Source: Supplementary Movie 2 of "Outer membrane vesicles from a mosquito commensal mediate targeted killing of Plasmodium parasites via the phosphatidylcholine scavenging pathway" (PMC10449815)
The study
The authors study outer membrane vesicles (OMVs) released by Serratia ureilytica Su_YN1, a bacterium living in the mosquito gut, and test whether and how they act on Plasmodium malaria parasites.

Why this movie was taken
It belongs to a motility test of Plasmodium berghei ANKA ookinetes, a stage that develops in the mosquito midgut. Ookinetes were cultured in vitro from blood of infected mice, incubated with purified Su_YN1 OMVs for 5 min at 25 °C (100 µg/ml in the movie legend and methods; the related figure legend says 50), then embedded in Matrigel and tracked. Movie 1 is the control without OMVs. Single brightfield-type view with black side bars; no fluorescence is shown. At the start, black arrows and labels mark three ookinetes; the other cells are not labelled. The methods say ookinetes were monitored for 15 min, but the time span and frame interval of this file are not given. Many frames are repeats. A scale bar at lower right in the last frame is too small to read reliably.

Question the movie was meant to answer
Do ookinetes pre-treated with OMVs glide through the Matrigel, and if so, how far and along what paths?

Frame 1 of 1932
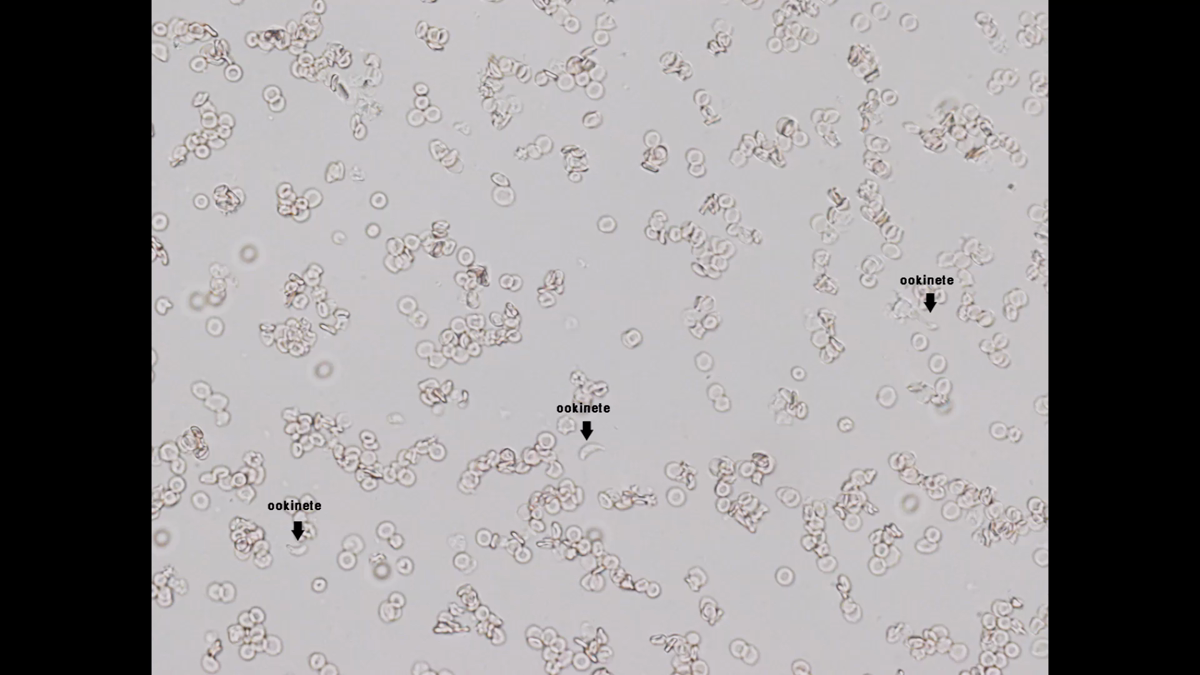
The motile actor here is the ookinete, the crescent-shaped stage that develops from a fertilised *Plasmodium* zygote and must leave the blood meal and cross the mosquito midgut wall. From other work, it glides without cilia or marked shape change: micronemes at its apical end secrete adhesins such as CTRP, and an actin–myosin motor anchored beneath the plasma membrane drives them rearward, pushing the cell forward. In Matrigel, healthy ookinetes corkscrew along helical paths at roughly 10 µm per minute [PMC4286792]. The experiment asks whether brief exposure to OMVs leaves this machinery working; the vesicles themselves are far too small to see here.

At the start, the central ookinete retains its slender, curved form, somewhat longer than a neighbouring red cell is wide, and a second crescent lies just beneath a small red-cell clump, so their pellicle and cytoskeleton have not grossly collapsed. The third arrow points to a thin, straight process joined to a pale, spiny body, probably a leukocyte remnant or debris; the process is probably the parasite, but it lacks the clear crescent outline. Shape does not establish that any of them is alive or that its motor is active. Mouse erythrocytes carried over from the culture, many clumped or stacked, dominate the field; having no motility, they can serve as landmarks separating true gliding from drift of the gel. A single frame cannot show movement, so motility remains open.

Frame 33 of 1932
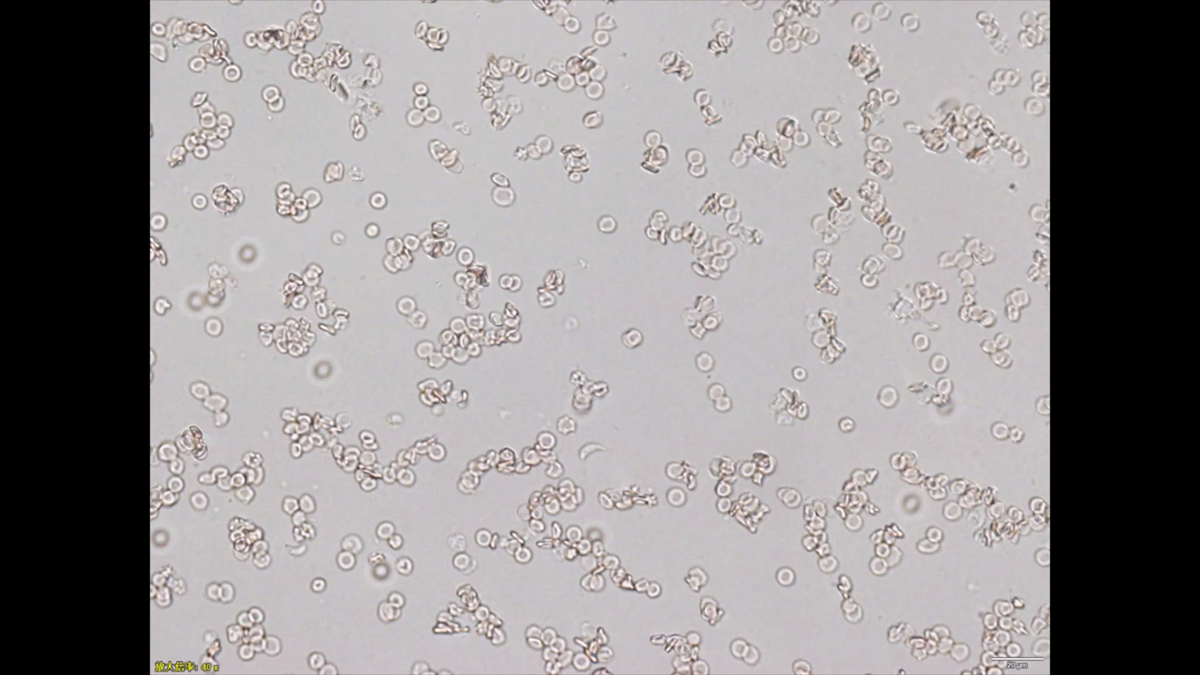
None of the three marked ookinetes has glided measurably over this interval. The central one, about 11 µm long by the scale bar, keeps the same position, heading and curvature beside its spiky (crenated) red-cell neighbour. The second still lies just beneath its red-cell clump, and the third, the thin process joined to the spiny body, keeps its place beside the same red cells. The red cells hold the same arrangement too, so the gel is not drifting and masking movement.

The second parasite is also a slender crescent, so at least two of the marked ookinetes keep the shape supported by their pellicle and microtubules. The third is too pale and straight to judge in the same way.

This stillness fits a stalled gliding motor or failed adhesion to the matrix, but it is very weak evidence. The labelled opening is one held image, so almost no observation time has passed, and even healthy ookinetes can pause.

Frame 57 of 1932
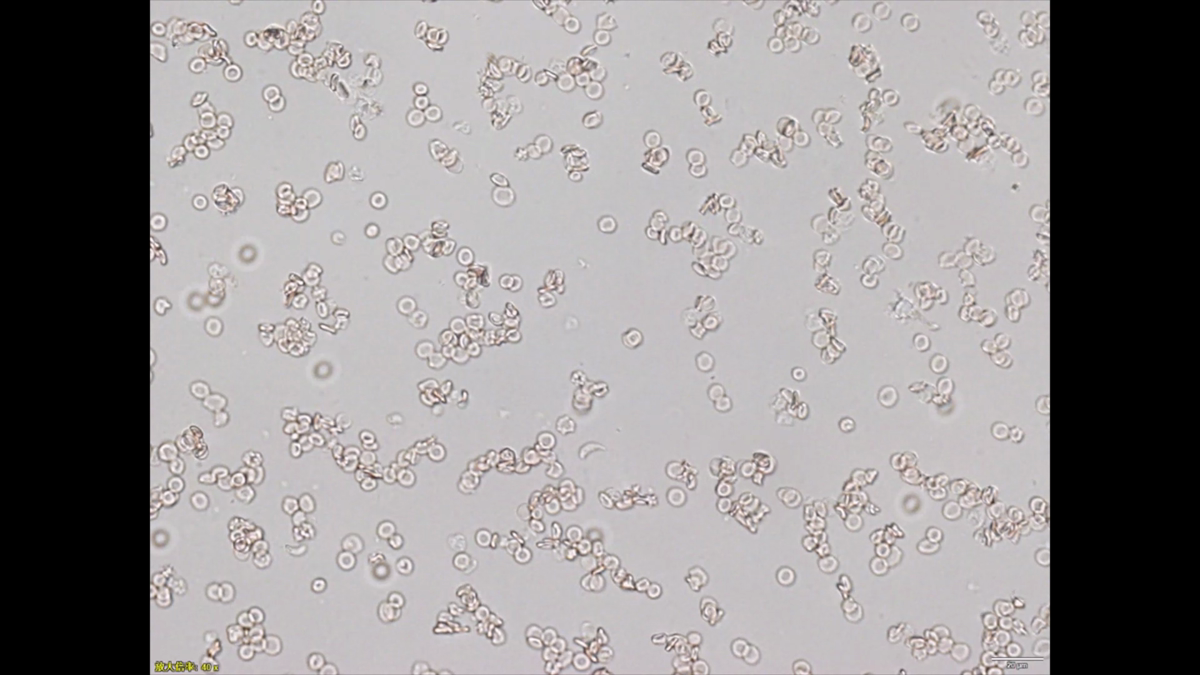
The ookinetes still show no gliding. The central parasite stays beside the same crenated red cell, with its curvature and heading essentially unchanged, and the second remains tucked under its clump. Slight differences along the central cell's edge are too small to count as bending or advance. The third, the thin process on the spiny body, also keeps its place.

Some time has probably passed: a tiny free particle and the tilt of a few red cells appear to shift slightly, while the clumps keep their places. Such small passive motions need no parasite motor, and they show that these frames do not repeat one moment.

Holding position while keeping the crescent form would fit loss of propulsion or grip without gross collapse of the pellicle. However, the interval is unknown and could be brief, so a normal pause remains possible, and the stillness cannot yet be attributed to the OMVs.

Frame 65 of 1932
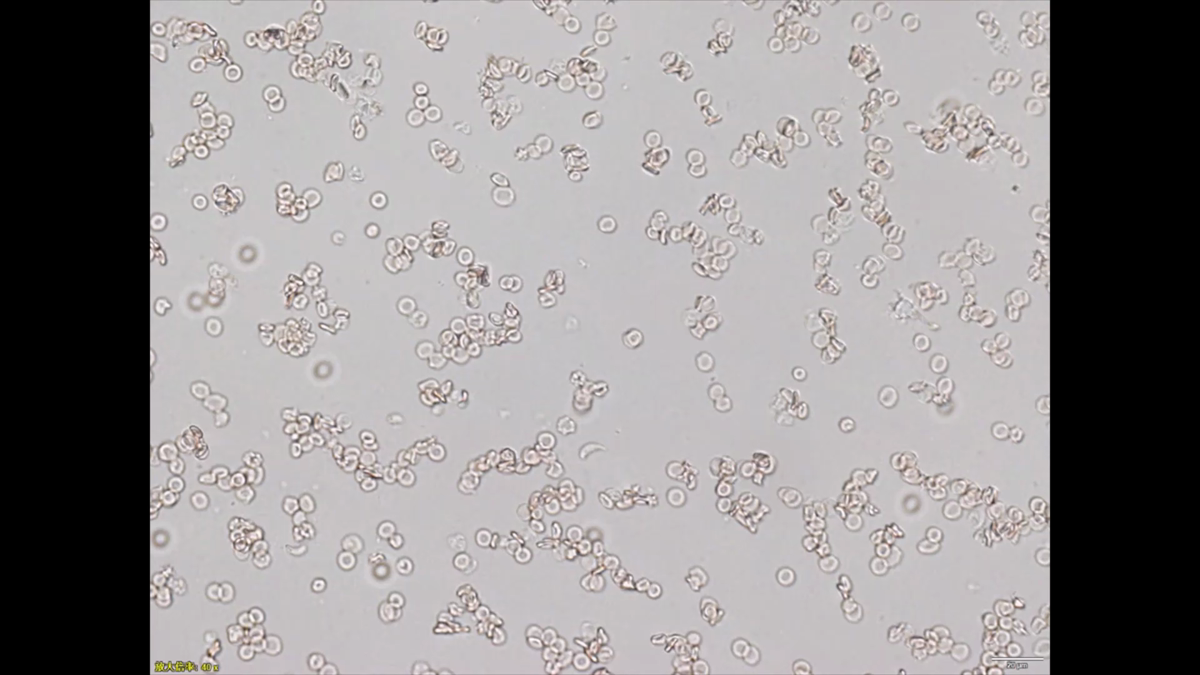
The ookinetes still show no gliding. The central parasite keeps its place, heading and crescent curve beside the crenated red cell, the second stays beneath its clump, and the third, thin and straight, stays joined to its spiny body. Most erythrocytes hold their arrangement, so gel drift is not hiding a parasite's advance.

A few stacked red cells do tilt further, continuing the change seen before, both in a compact stack far from the parasites and in a larger clump near it. No parasite is visible among them, so this is probably passive settling or rocking of loosely stuck cells. It means that real time is passing while the ookinetes stay still.

Nothing here distinguishes a motor that has stopped from one that is running without grip on the matrix, or from a resting cell. The stretch is short and adds little evidence about an OMV effect, beyond showing that the two clear crescents keep their shape.

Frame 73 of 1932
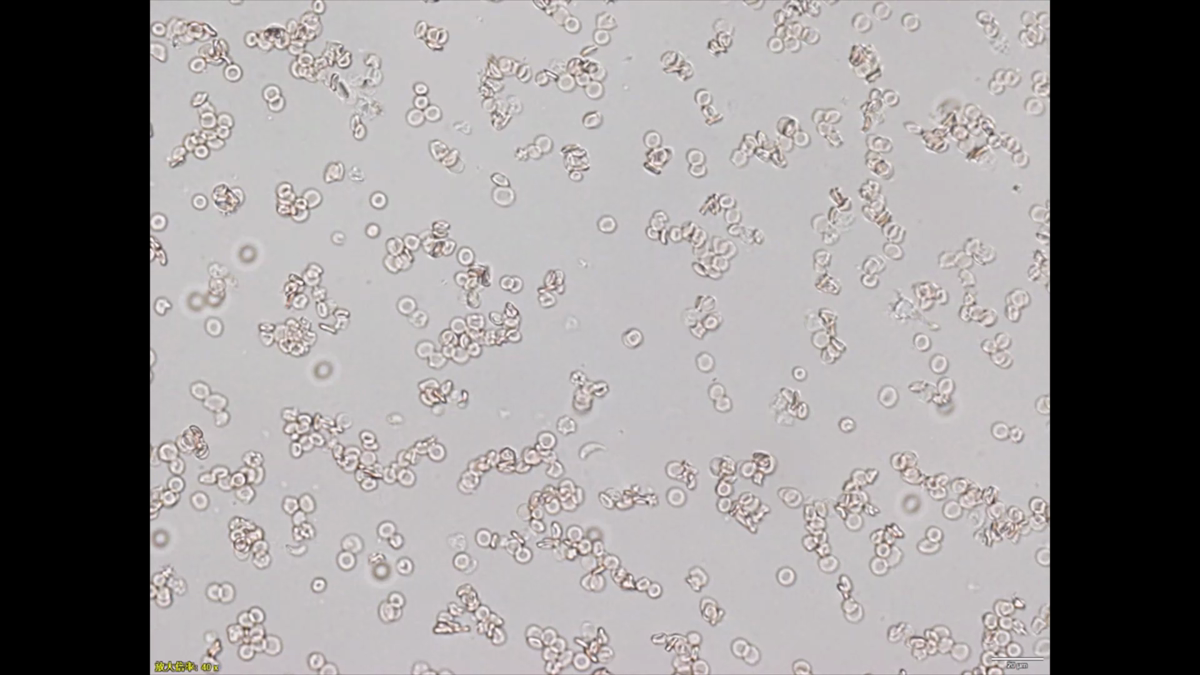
The ookinetes remain where they were, while one red-cell stack is beginning to come apart. The central parasite keeps the same distance and heading relative to its crenated red-cell neighbour, the second stays under its clump with its crescent intact, and the third stays joined to its spiny body. Most erythrocytes hold their positions, so neither gliding nor gel drift is evident.

In the compact stack far from the marked parasites, the cells turn further and start to slide away from the face-on disc they were touching. No ookinete is seen pushing them, so weakening contact between red cells, with settling or slight fluid movement, is the likelier cause.

The pale, spiny body beside the third parasite also keeps its form. It is probably a leukocyte remnant or aggregated debris, though without a label that is a guess; if it is stuck to the parasite, contact could hold this one still for reasons unrelated to OMVs. The stretch is too short to separate a stalled motor or lost grip from a pause.

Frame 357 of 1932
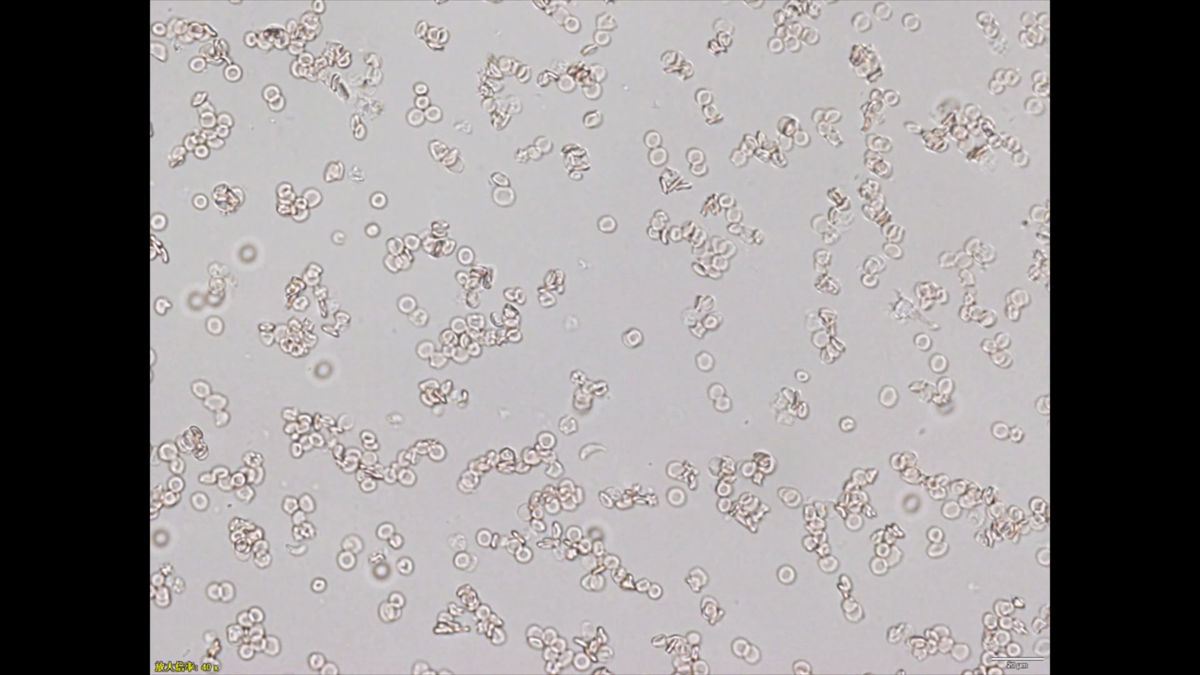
None of the three marked ookinetes has glided, although red cells have clearly rearranged over this longer stretch. The central parasite keeps its place, heading and curvature beside its crenated neighbour, the second stays under its clump, and the third keeps its place against the spiny body. Meanwhile the loosening red-cell stack has opened: two face-on discs stay behind, and a group of edge-on cells has moved about 10 µm away from them, some one and a half red-cell diameters. Elsewhere a red-cell pair has shifted toward a neighbouring clump, in a similar direction.

These local shifts, among mostly fixed neighbours, probably reflect loosely held erythrocytes settling or being carried by weak fluid movement in soft gel. An unmarked parasite pushing them is possible, but none can be traced doing so.

The rearrangement makes a brief pause less likely. Sustained stillness with preserved shape fits lost propulsion or traction after OMV exposure, but cannot separate these from death, or show cause without the control.

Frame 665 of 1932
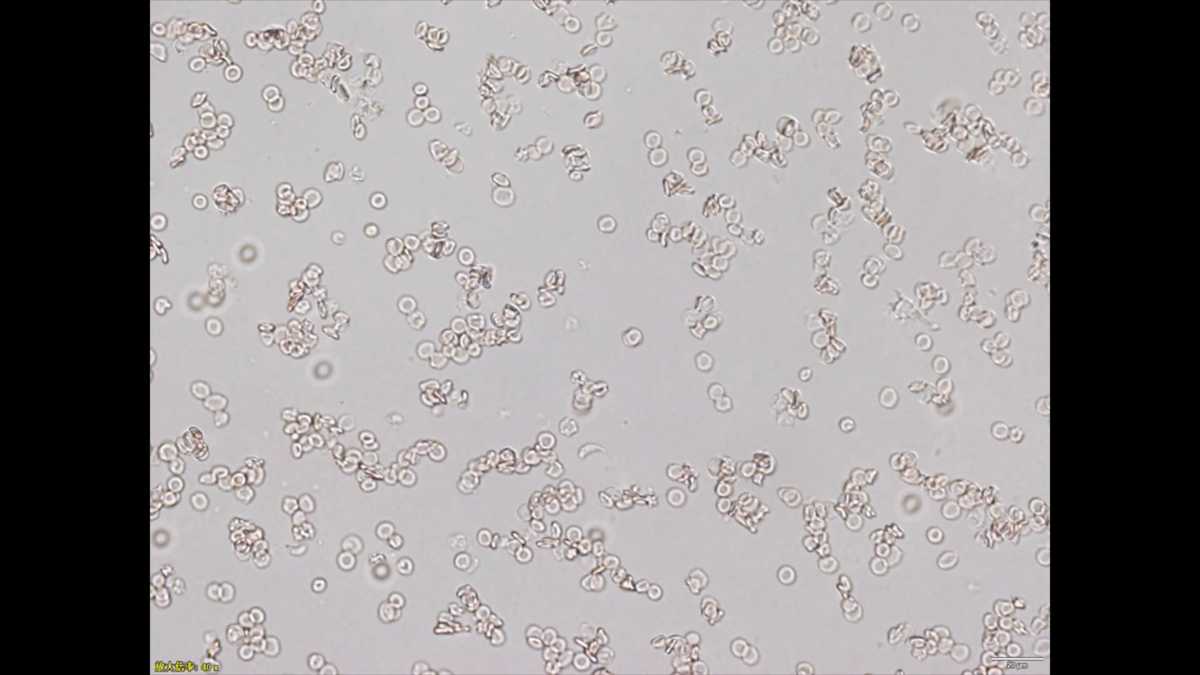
The marked ookinetes still make no net progress through the Matrigel, while nearby red cells keep loosening and turning. The central crescent tilts by only about four or five degrees without advancing, as the crenated cell beside it turns slightly more. The second holds its place and heading beneath its clump, and the third stays against its spiny body.

Elsewhere, a touching red-cell pair has come apart and its oval member has drifted off, and a small pair has shifted against a neighbouring chain and changed tilt. The travelling red-cell group has almost stalled over this stretch. These scattered displacements probably reflect settling, weak fluid movement and weakening cell-cell contacts, since no parasite can be seen pushing the cells. They show that the matrix still allows local movement, though not that it is equally permissive around each ookinete.

A slow tilt of a few degrees without advance looks like passive turning rather than gliding. A second long stretch without displacement makes an ordinary pause less likely. Lost motor force or poor adhesion remain plausible; the preserved crescents argue against gross lysis, but a dead parasite could also keep this shape.

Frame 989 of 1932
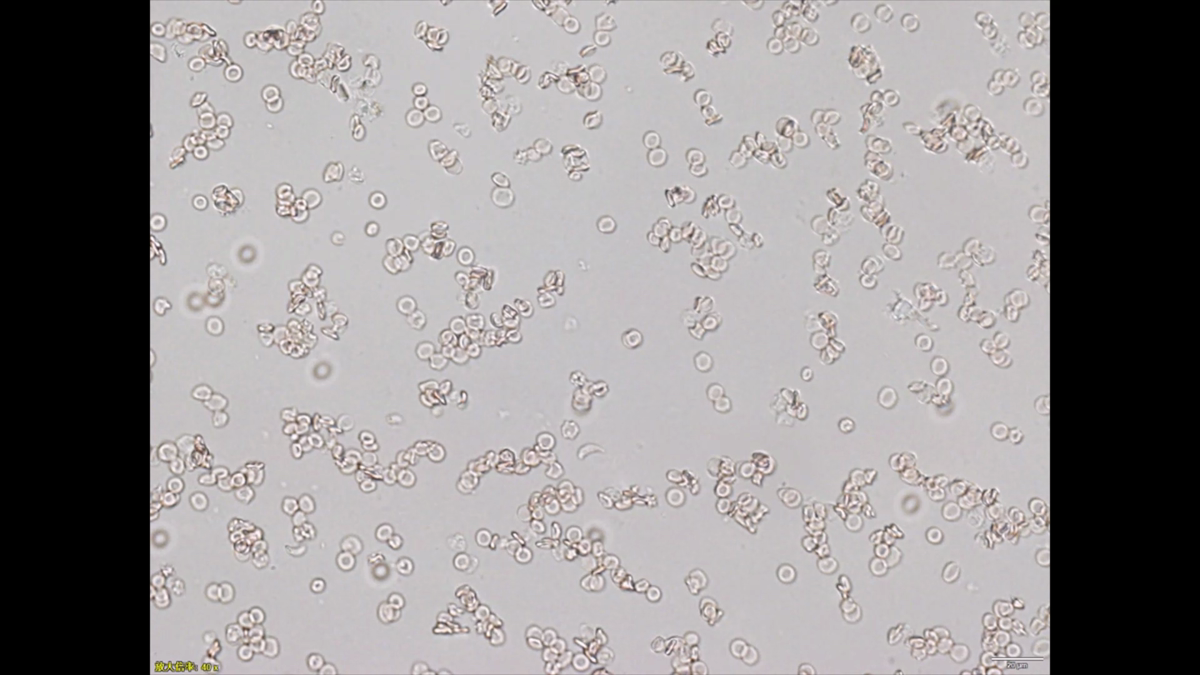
The marked ookinetes still generate no net movement. The central crescent keeps its place, heading and curvature, although its crenated neighbour turns by roughly 20 degrees and creeps about a micrometre closer. The second remains under its clump. The third stays against its spiny body; a small free particle comes to lie along its edge, probably debris carried there passively.

Red cells elsewhere keep regrouping: a compact stack near the edge of the field has tipped and spread against the adjoining discs, and the travelling group has turned onto a new axis and moved on by a few micrometres. The isolated oval erythrocyte has also rotated and shifted. Weakening contacts between red cells, which I suggested earlier, cannot explain a lone cell turning, so settling or local fluid motion probably contributes too.

Passive forces therefore reorient an erythrocyte right beside the central parasite while the parasite hardly turns. The ookinetes may be anchored by the gel or by residual adhesion, so their stillness need not mean lost grip; a stopped motor or death fits equally well.

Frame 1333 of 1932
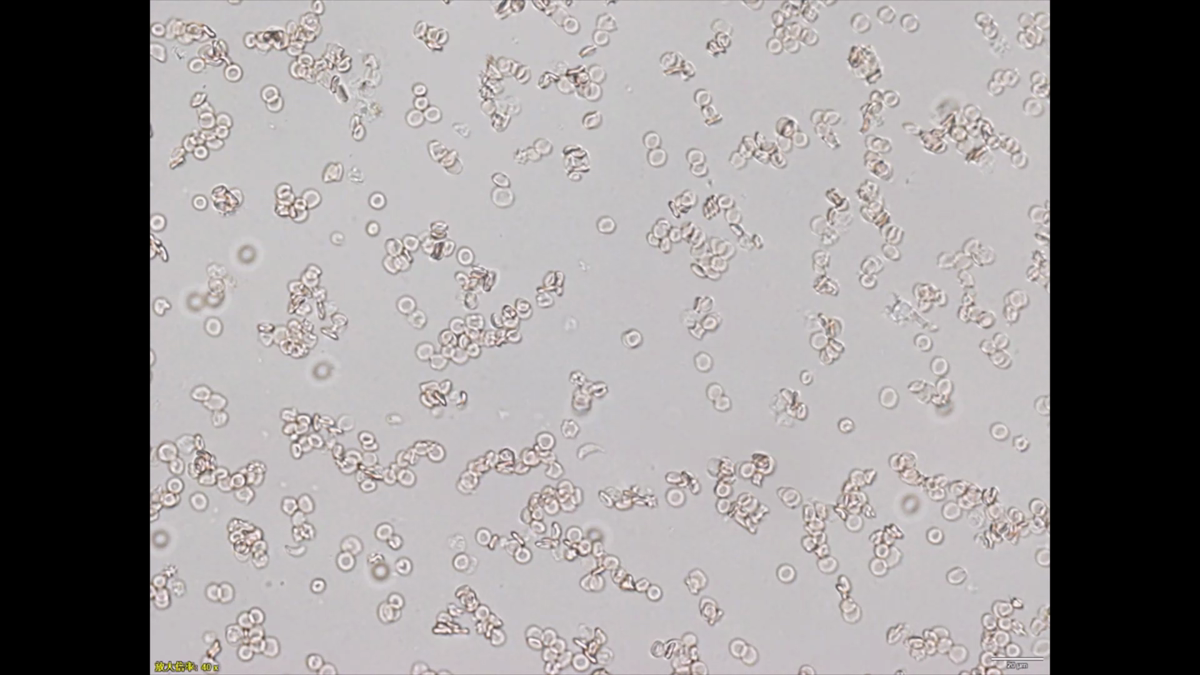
No marked ookinete has glided over this longer stretch, although red cells around them are still being turned and displaced. The central crescent keeps its position and curve beside the crenated cell, and the second stays beneath its clump. The third also keeps its place against the spiny body; the small particle on it shifts toward its tip and then across it. That particle moves broadly the same way as the drifting red cells, so passive drift is likelier than transport along the parasite's surface, which would be a sign of a working motor.

The travelling group of erythrocytes has turned again and moved about 4 µm toward the larger cluster beneath it, which barely moves. The tipped stack near the field's edge has split, leaving two cells behind while the rest comes to lie against the neighbouring chain. The lone oval erythrocyte has also rotated further. No parasite is visible pushing them, so settling or local fluid movement remains the likeliest cause.

An active motor with poor grip might be expected to rock or flex the parasite, but neither crescent visibly does so. This leans slightly toward a stopped motor, death or firm anchoring over slipping, though small movements could be missed. Intact outlines show no gross lysis, but viability remains untested.

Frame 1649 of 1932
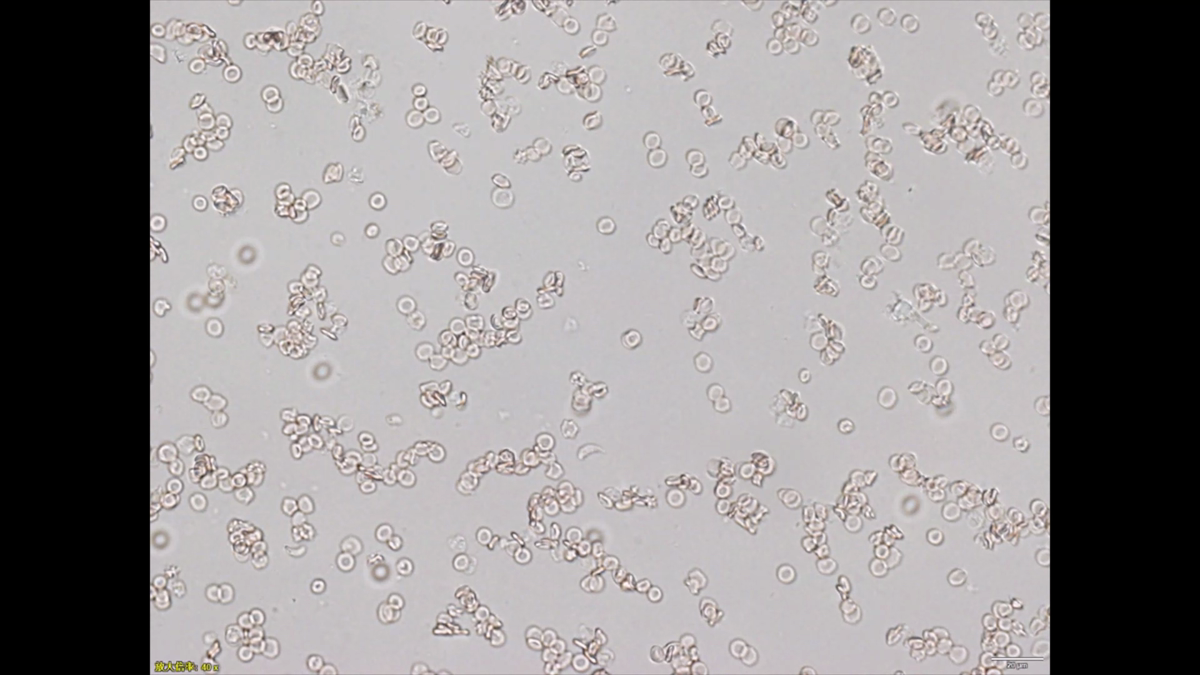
The marked ookinetes remain stationary through another long stretch in which the erythrocytes keep rearranging. The central crescent holds its position, heading and curvature beside the crenated cell, the second stays beneath its clump, and the third stays against its spiny body.

The travelling red-cell group has nearly closed its gap to the larger cluster below it, and the stack near the field's edge now sits more tightly against its neighbouring chain. In the clump beside the central ookinete, a cell at the margin now lies more edge-on. Contacts between red cells can therefore re-form as well as loosen, probably through passive settling and cell-cell adhesion, since no parasite is seen driving these shifts.

Movement so close to the central parasite makes a completely rigid local gel less likely, although the parasite itself could still be held. The persistent stillness fits failed propulsion or death without gross lysis. It does not locate the defect in the motor, adhesin secretion or energy supply, and attributing it to OMVs needs the untreated control.

